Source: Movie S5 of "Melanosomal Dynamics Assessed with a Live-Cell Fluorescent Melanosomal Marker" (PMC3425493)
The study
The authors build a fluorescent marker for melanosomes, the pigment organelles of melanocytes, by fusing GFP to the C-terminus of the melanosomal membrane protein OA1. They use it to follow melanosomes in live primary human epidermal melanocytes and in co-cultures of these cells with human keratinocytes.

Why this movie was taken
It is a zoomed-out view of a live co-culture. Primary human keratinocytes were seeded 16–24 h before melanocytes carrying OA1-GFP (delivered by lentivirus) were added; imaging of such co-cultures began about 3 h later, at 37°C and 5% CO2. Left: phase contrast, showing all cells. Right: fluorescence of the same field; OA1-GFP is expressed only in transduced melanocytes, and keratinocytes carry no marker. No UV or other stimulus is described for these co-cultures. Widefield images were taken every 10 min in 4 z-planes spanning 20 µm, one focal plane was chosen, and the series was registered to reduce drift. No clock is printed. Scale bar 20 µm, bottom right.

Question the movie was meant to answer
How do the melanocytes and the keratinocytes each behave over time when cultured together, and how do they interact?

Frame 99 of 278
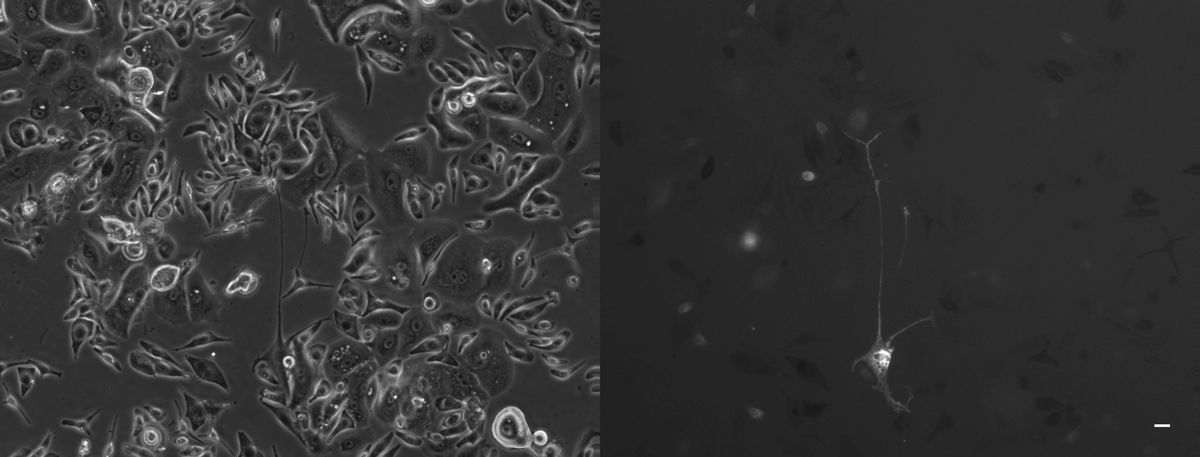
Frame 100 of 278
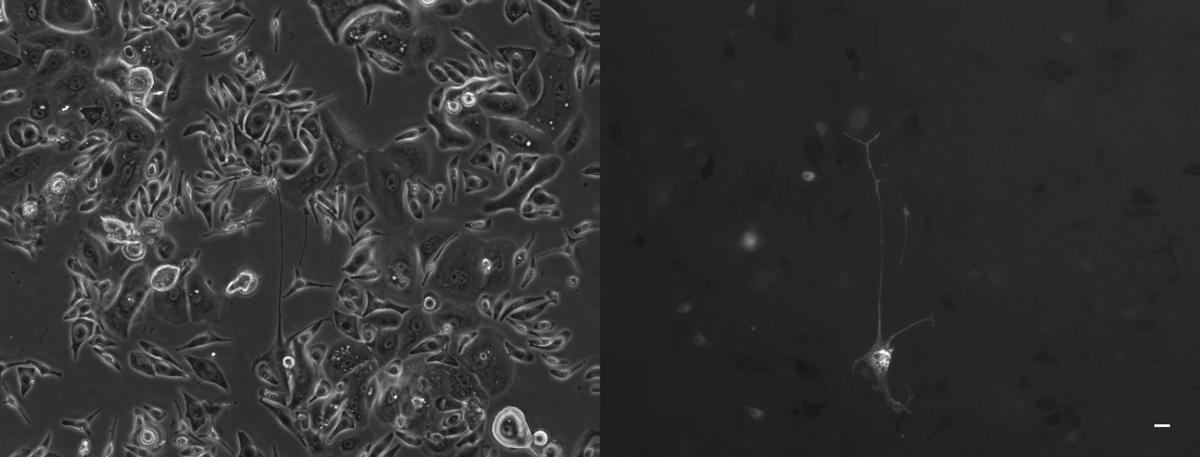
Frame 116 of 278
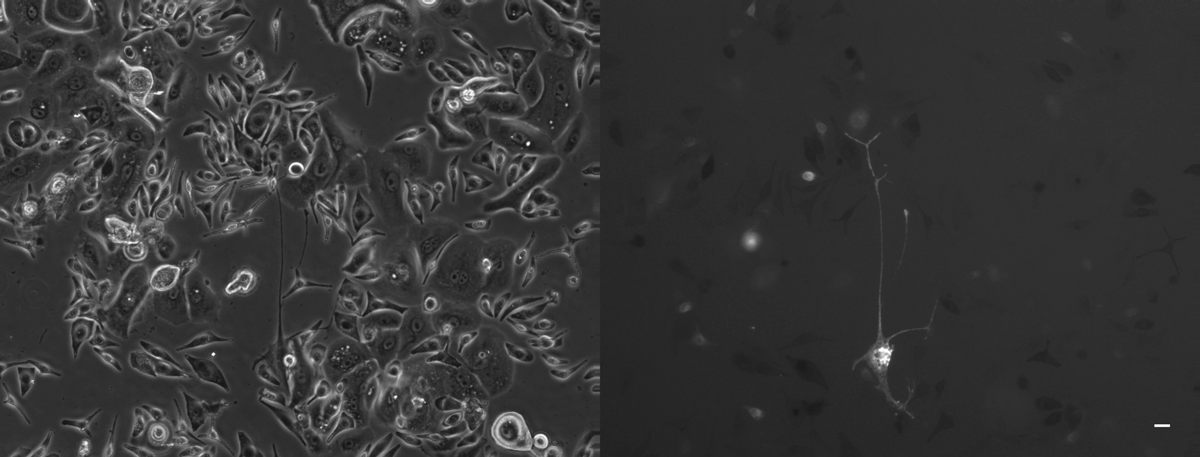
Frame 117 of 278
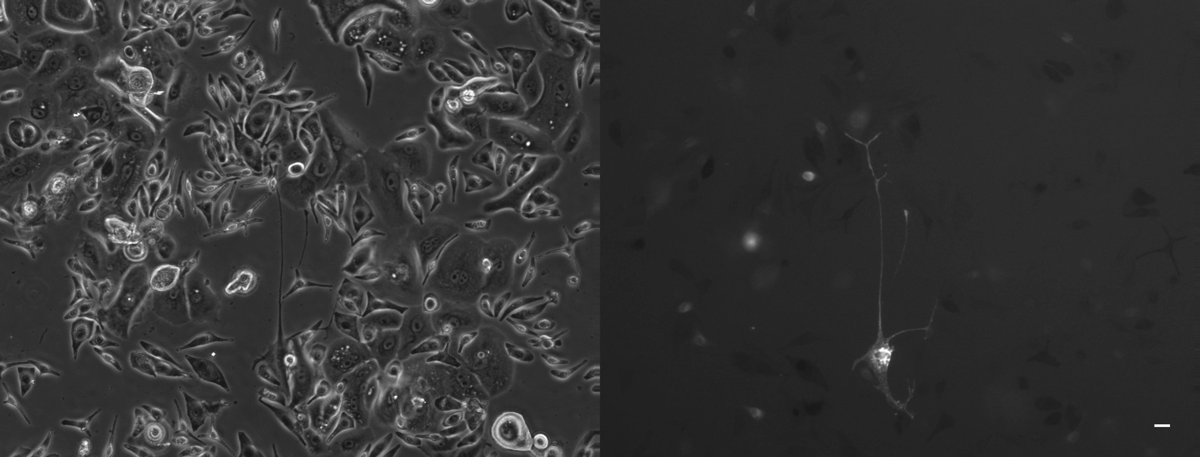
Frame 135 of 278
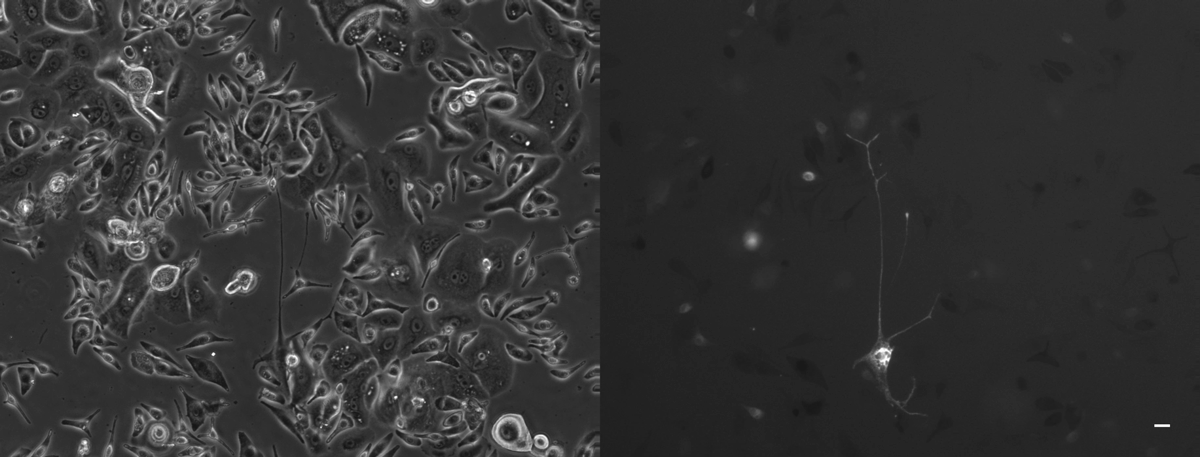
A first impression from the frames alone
A dendrite is removed by zippering onto its sister, not by simple retraction to the soma. Seen: the proximal label fades, and a faint thread from the distal remnant joins the longer dendrite at a point that climbs away from the soma. The longer dendrite later bends toward the clump, takes it up as a varicosity and straightens. Established: in cultured olfactory axons, zippering reflects shaft adhesion competing with tension [PMC5478281]. Inference: melanocyte dendrites may self-adhere and use the same force balance to prune a branch while conserving its membrane. Fusion is not shown.

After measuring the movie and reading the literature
Pigment cell reabsorbs an arm into its neighbour
In one event in one pigment cell, a long arm was not pulled straight back into the cell body: its thinned base slid about 74 micrometres up a neighbouring arm of the same cell, which bent over, took up the leftover swelling and straightened again.

This is one event in one cell, and the cause is untested. Tension, membrane continuity and adhesion cannot be measured from this file.

Early in the movie the melanocyte has two long dendrites leaving the soma side by side; the shorter has a spread tip on a keratinocyte. Their shared fork climbs and falls back between about frames 35 and 65.

From frame 64 the base of the shorter dendrite empties. In the higher-resolution twin movie, S4, the stump sinks into the soma while a bright bead slides down the old line. The shaft does not recoil, which suggests a tether too thin to see; a brief cut at frames 70-73 is not excluded. By frames 76-78 a thin segment ends on the flank of the longer dendrite. From there a small thorn, seen in phase contrast and GFP, climbs by 74 µm in 20 h, with one slip backwards. A faint line joins thorn to remnant in 7 of 9 time windows, above 8 null lines in each; it is missing at frames 96-107, where GFP also shows the thorn in only 2 of 12 frames although phase shows it in 10.

About frame 170-174 the tip lets go and its swelling moves inward. The junction then speeds up to 12 µm/h; the longer dendrite is drawn 12.5 µm sideways, takes in the swelling, and straightens by about frame 220. The swelling then drifts towards the soma. Another process of the same cell simply snaps back into the soma within about two frames, so the sister route is not this cell's only one.

The observation holds, and 'not simple retraction to the soma' is right. 'Zippering' claims more than the pixels show. In axons it is adhesion working against tension. A shortening branch dragging a continuous three-way junction would look the same, as when two membrane tubes coalesce. The bend during the fastest climb shows pulling; the acceleration after tip release suits either view. Membrane conservation and fusion are not shown.

The paper uses this dendrite in Fig. 6 and Movie S4 for melanosome transfer, and says it retracts towards the cell body; the last panel stops before the merger. I found no report of a melanocyte branch absorbed by its sister, but moving junctions and shaft merging are known in axons. It is a new case of a known kind. A membrane dye at 10-30 s intervals and laser cutting of the thread would decide whether tension drives or resists the climb.

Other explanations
1. Simple retraction to the soma, as the paper describes: rejected for the distal part, because the swelling joins the sister about 100 µm above the soma. Probability 0.03.
2. The base was severed at f70-73 and the remnant later adhered or fused to the sister. For: the label-free gap, the retracting stump, no line detected at f96-107. Against: no recoil, the bead moving towards the soma, a thin segment reattached by f76-78. The small three-armed keratinocyte overlying the shaft could have held a cut end, though the thorn lies below that cell until about f148. Probability 0.12.
3. The thread belongs to another cell: its visible part is GFP-positive and continuous with the melanocyte's own remnant; the dark three-armed cell stays put. Probability 0.02.
4. Focus, bleaching or registration artefact: phase shows the same junction, drift is 0.2 px or less, and the out-of-plane intervals (about f5 and f31) come earlier. Probability 0.01.

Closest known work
PMC5478281 (opened), the nearest: zippering between axon shafts of cultured olfactory neurons, S=2T(1-cos(β/2)), mean angle 51°, tension favouring unzippering. Same: moving Y junctions and shaft merging. Differs: neurons, separate axons, bundles form. Left as new: a branch of one melanocyte removed by absorption into its sister, with its swelling carried over. It cites earlier three-segment tension balance without adhesion (Bray 1979; Condron and Zinn 1997; Shefi 2004; Anava 2009; not opened).
PMC3425493 (source, opened): same event, read as retraction to the cell body; merging not described.
PMC11900186 (opened): two membrane tubes from one vesicle coalesce into a three-way junction, and small bulges merge with junctions. Same: the physical alternative to adhesion. Differs: nanotubes, seconds, no melanocyte.
PMC4699001 (not opened; search result): meeting abstract on axon zippering.
PMC7461560 (not opened): melanocyte dendrites secrete melanosome clusters; here the swelling stays with the cell.

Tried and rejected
GFP totals as a test of conservation: sister plus remnant stays about 4,200-6,700 units from f66 on, but the background steps and 8-bit scaling are too large to conclude. First clump tracking locked onto the soma and was redone in S5. First averaging of the faint thread was weak because frame brightness was left in; repeated with per-frame background, a positive control and 8 null lines (a check failed with an error). Opening angle did not separate adhesion from branch tension. The phase junction track is unusable after about f180. A second example in the lower branch is incomplete. Ten searches found no melanocyte report of a branch absorbed by a sister.

